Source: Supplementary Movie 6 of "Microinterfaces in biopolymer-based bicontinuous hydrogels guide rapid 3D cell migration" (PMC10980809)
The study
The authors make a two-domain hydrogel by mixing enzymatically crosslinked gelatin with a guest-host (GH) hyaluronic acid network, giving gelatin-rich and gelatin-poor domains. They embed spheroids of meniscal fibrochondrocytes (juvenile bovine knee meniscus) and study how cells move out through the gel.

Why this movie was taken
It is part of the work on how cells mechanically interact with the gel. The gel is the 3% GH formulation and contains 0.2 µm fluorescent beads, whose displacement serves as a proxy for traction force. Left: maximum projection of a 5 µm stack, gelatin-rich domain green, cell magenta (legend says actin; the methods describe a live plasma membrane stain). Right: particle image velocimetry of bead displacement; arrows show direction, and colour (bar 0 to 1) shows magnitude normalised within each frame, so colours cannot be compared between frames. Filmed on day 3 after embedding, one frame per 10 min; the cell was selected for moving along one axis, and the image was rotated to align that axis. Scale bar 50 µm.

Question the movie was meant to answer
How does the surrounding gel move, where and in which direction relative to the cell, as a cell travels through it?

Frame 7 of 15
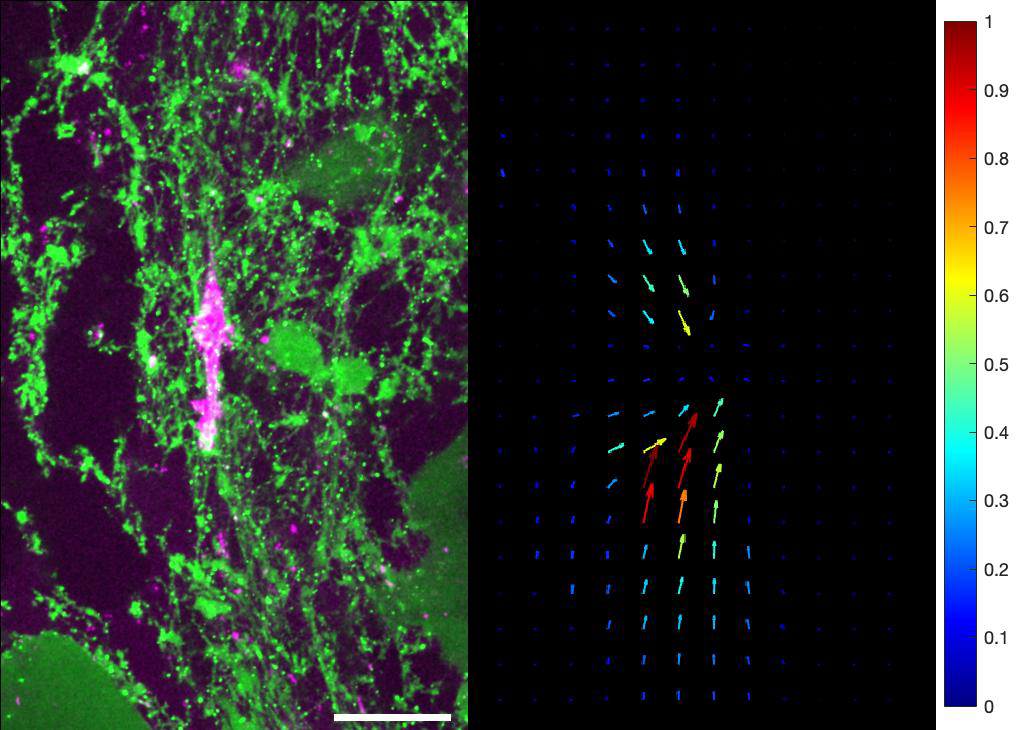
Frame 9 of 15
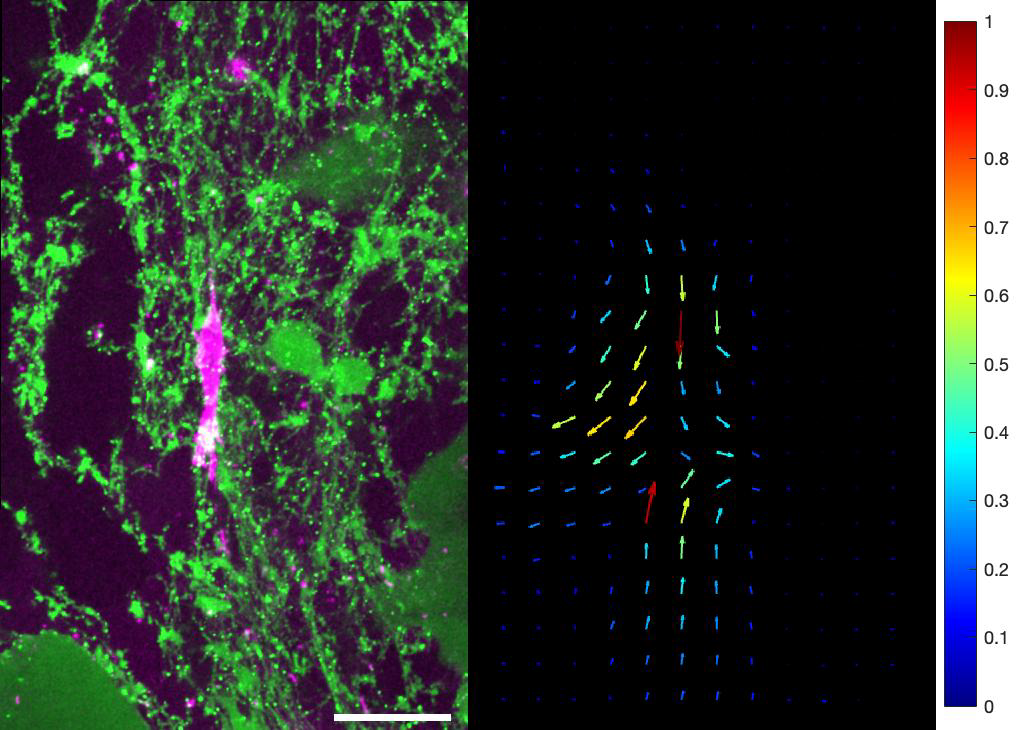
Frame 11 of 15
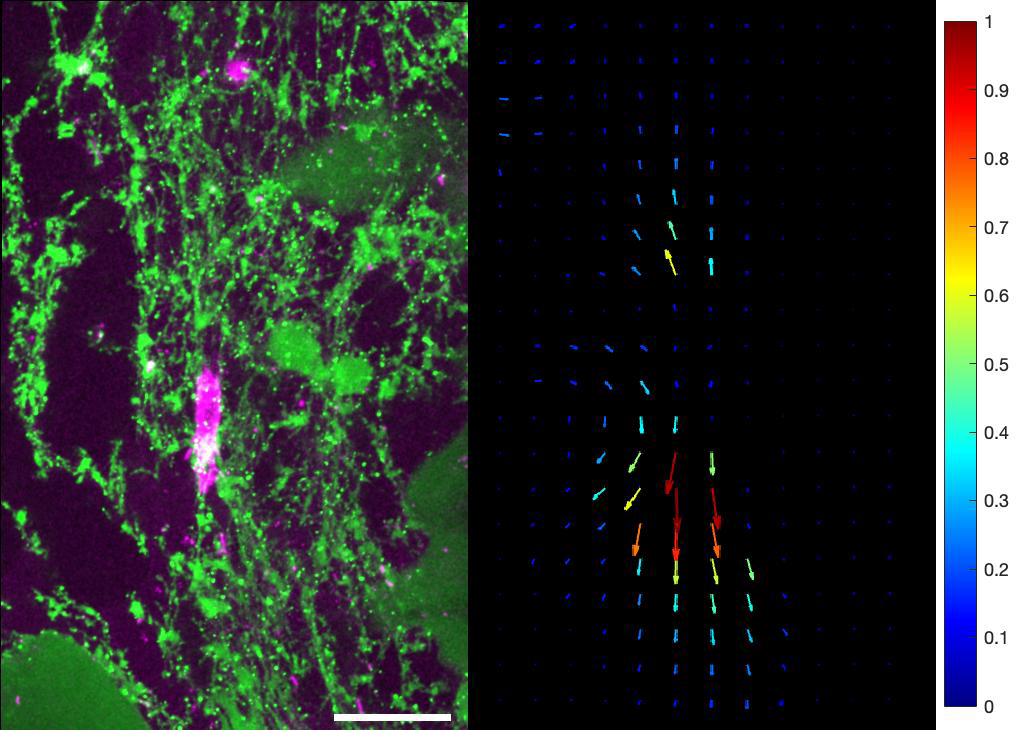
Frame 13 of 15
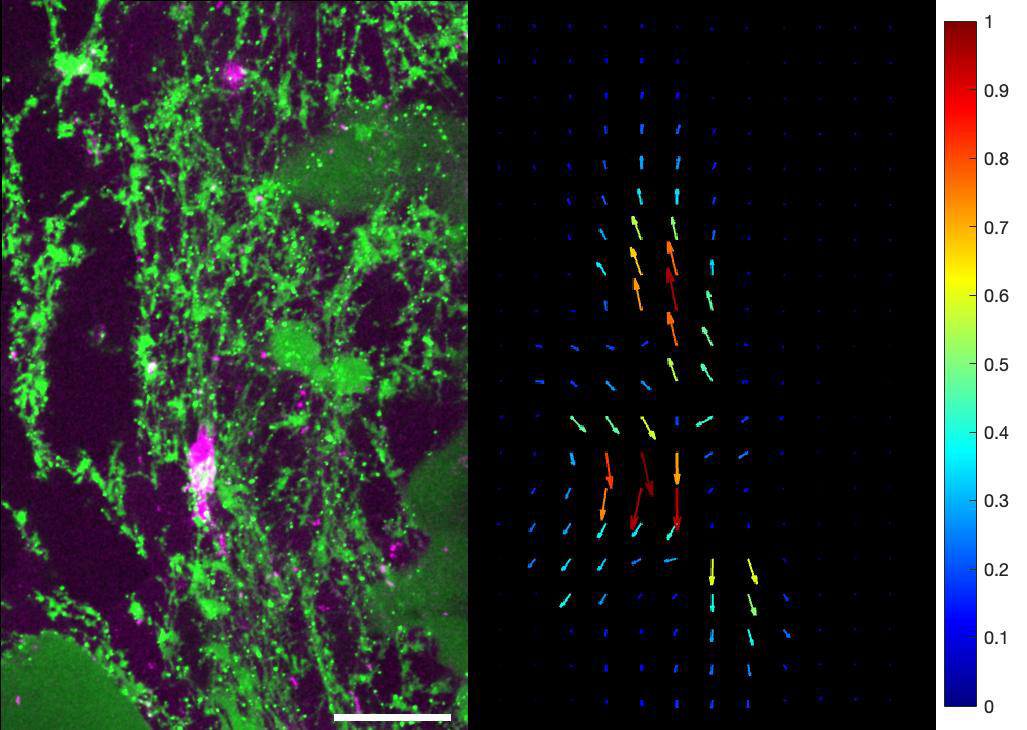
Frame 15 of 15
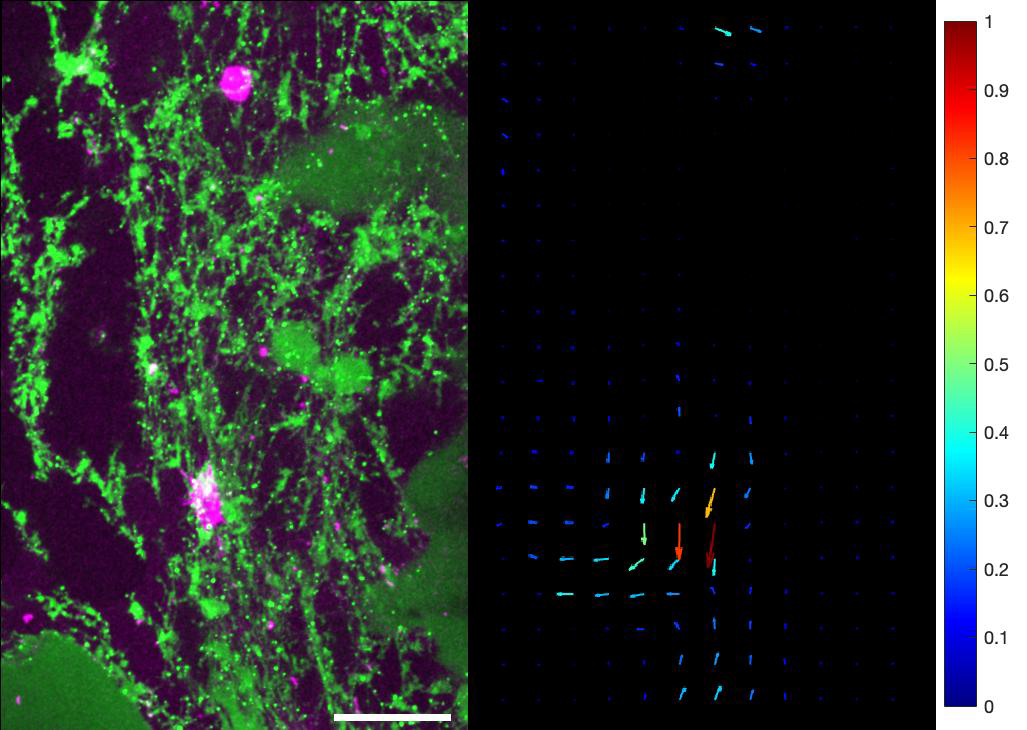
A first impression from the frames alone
Gelatin-rich material gathers at the cell front and travels with the cell. Seen: overlap of gelatin and membrane signals is small at first, strong at the leading end from frame 7, and covers most of the compact cell by frames 13-15. The overlap moves forward with the cell. Notes trace much of it to a clump that lay ahead in frame 1, was pulled in, overrun and then carried forward. Inference: the cell may collect and compact the gel it grips, so it migrates on a plug of condensed ligand that it partly transports. This would give it a self-made, stiffer local substrate. Uptake, or strands lying above or below the cell in the projection, could look the same.

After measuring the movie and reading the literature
Crawling cell tugs, overruns and drags gel clump
In the one cell filmed, a gelatin clump already lying in its path is pulled back about 8 µm towards the oncoming cell, overrun, and dragged forward about 15 µm; this fits the pull, drag and release of gel that the paper already describes, and gathering of extra gelatin by the cell was not shown.

As this fibrochondrocyte moves down the frame, a bright gelatin clump comes to lie on its leading end and then over most of it. The first reader saw a real event but over-read part of it. Everything below concerns one clump, one cell, one movie; the two other movies opened cannot test it.

What could not be tested comes first. Adhesion and contraction were not blocked here, depth is lost in the projection, stiffness was not measured, and the movie ends before the clump is released.

The clump was there before the cell. It lies in the path from frame 1, so the white overlap is not membrane signal leaking into green. It is drawn about 20 px (8.5 µm) towards the cell by frame 9, then moves about 35 px (15 µm) forward by frame 15. All four consistent patches agree, though only four of 55 passed the filter; far gel moves about 1 px. Roughly half of the forward trip undoes the earlier pull.

The cell overruns the clump. The brightest gelatin is 3 µm behind the tip in frame 7 and 20 µm in frame 9. It then roughly keeps that distance while the rear retracts, so it ends at 86% of cell length behind the front. 'Gathers at the front and travels with the cell' is half right: it is carried for a while but ends at the rear. Overlap was not small initially (42% of cell pixels already bright), and summed green under the cell falls at the end.

Gathering is not established. The neighbourhood brightens by 15%, about one standard deviation of boxes elsewhere. The clump's bright area grows about 40%, but so did 3 of 27 comparison boxes. Gel that was shortened in frame 9 had lengthened by frame 15, with shortening now ahead of the clump: a travelling strain, not a growing plug.

The source paper reports this motion: pulling in front, forward displacement during passage, release afterwards, with this cell as the example and two more plotted. Related work shows fibre recruitment and recoil and irreversible densification.

A possible extra, lasting forward transport of gel, did not survive checking. Gel behind the cell is still 2-5 µm forward at the end, but all 53 of 53 patches there were still recoiling.

Verdict: an accurate close-up of a reported cycle, not a new mechanism. A decisive test would relax the cell after passage and ask, in single optical sections, whether clump and wake return.

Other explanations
1) Self-made plug of condensed ligand carried as a stiffer substrate (about 8%). For: stand-off behind the front is nearly constant in f9-15; bright area of the moving box grows x1.38. Against: clump is at the rear end of the cell by f15; summed green under the cell falls; 3 of 27 boxes elsewhere brighten as much; earlier shortening reverses. Stiffness not measured.
2) Uptake of gelatin (about 3%). For: puncta within the outline in f13-15. Against: the clump is extracellular in f1 and tracks through f15 with its neighbours. Small uptake is not resolvable.
3) Clump above or below the cell and merely passed (about 4% as the whole explanation). Against: moves -20 then +35 px against about 1 px control, so it is mechanically coupled. Green is low under the cell rear in f10-12 (68-82), suggesting the body displaces gel within the slab. Depth unknown.
4) Imaging artefact. Drift: stacks were drift corrected twice and far patches move about 1 px. Bleaching: green reference falls 8%, corrected. Bleed-through: clump seen before the cell arrives. Saturation: 2-4% of pixels in the clump box. Cannot produce the motion; saturation and projection limit mass estimates.

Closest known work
Nearest: PMC10980809 (source, opened): same cell and same pull, drag and release. Left over: following one clump along the cell, a detail.
PMC6414652 (opened in passages): cells in synthetic fibre matrices recruit fibres toward the body; rear adhesion failure gives sudden recoil and forward translocation. Differs: fibres, sudden slingshot.
PMC9098560 (opened in passages): cancer cells in collagen, fibre displacements of some µm in 10 min with different directions at front and rear. Differs: no single material element followed.
PMC5635002 (opened in passages): cell pairs irreversibly densify collagen without fibre creation or degradation. Close to a residual-strain reading; differs: mainly cell pairs in collagen.
PMC3382645 (opened in passages): smooth muscle cells 'haul up' and compact collagen over hours.
PMC11244807 (densification model): listing only, not opened.

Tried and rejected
Plateau of residual shift behind the cell (withdrawn: still recoiling in 53 of 53 patches). Box gelatin gain and bright-area gain as proof of gathering (within scatter). Unfiltered far tracks as control (mismatches). Dense optical flow as sole displacement measure (gives larger residuals in the wake, e.g. +18 px at y 300 against +8 for consistent patches). Movies 4 and 5 as replicates.

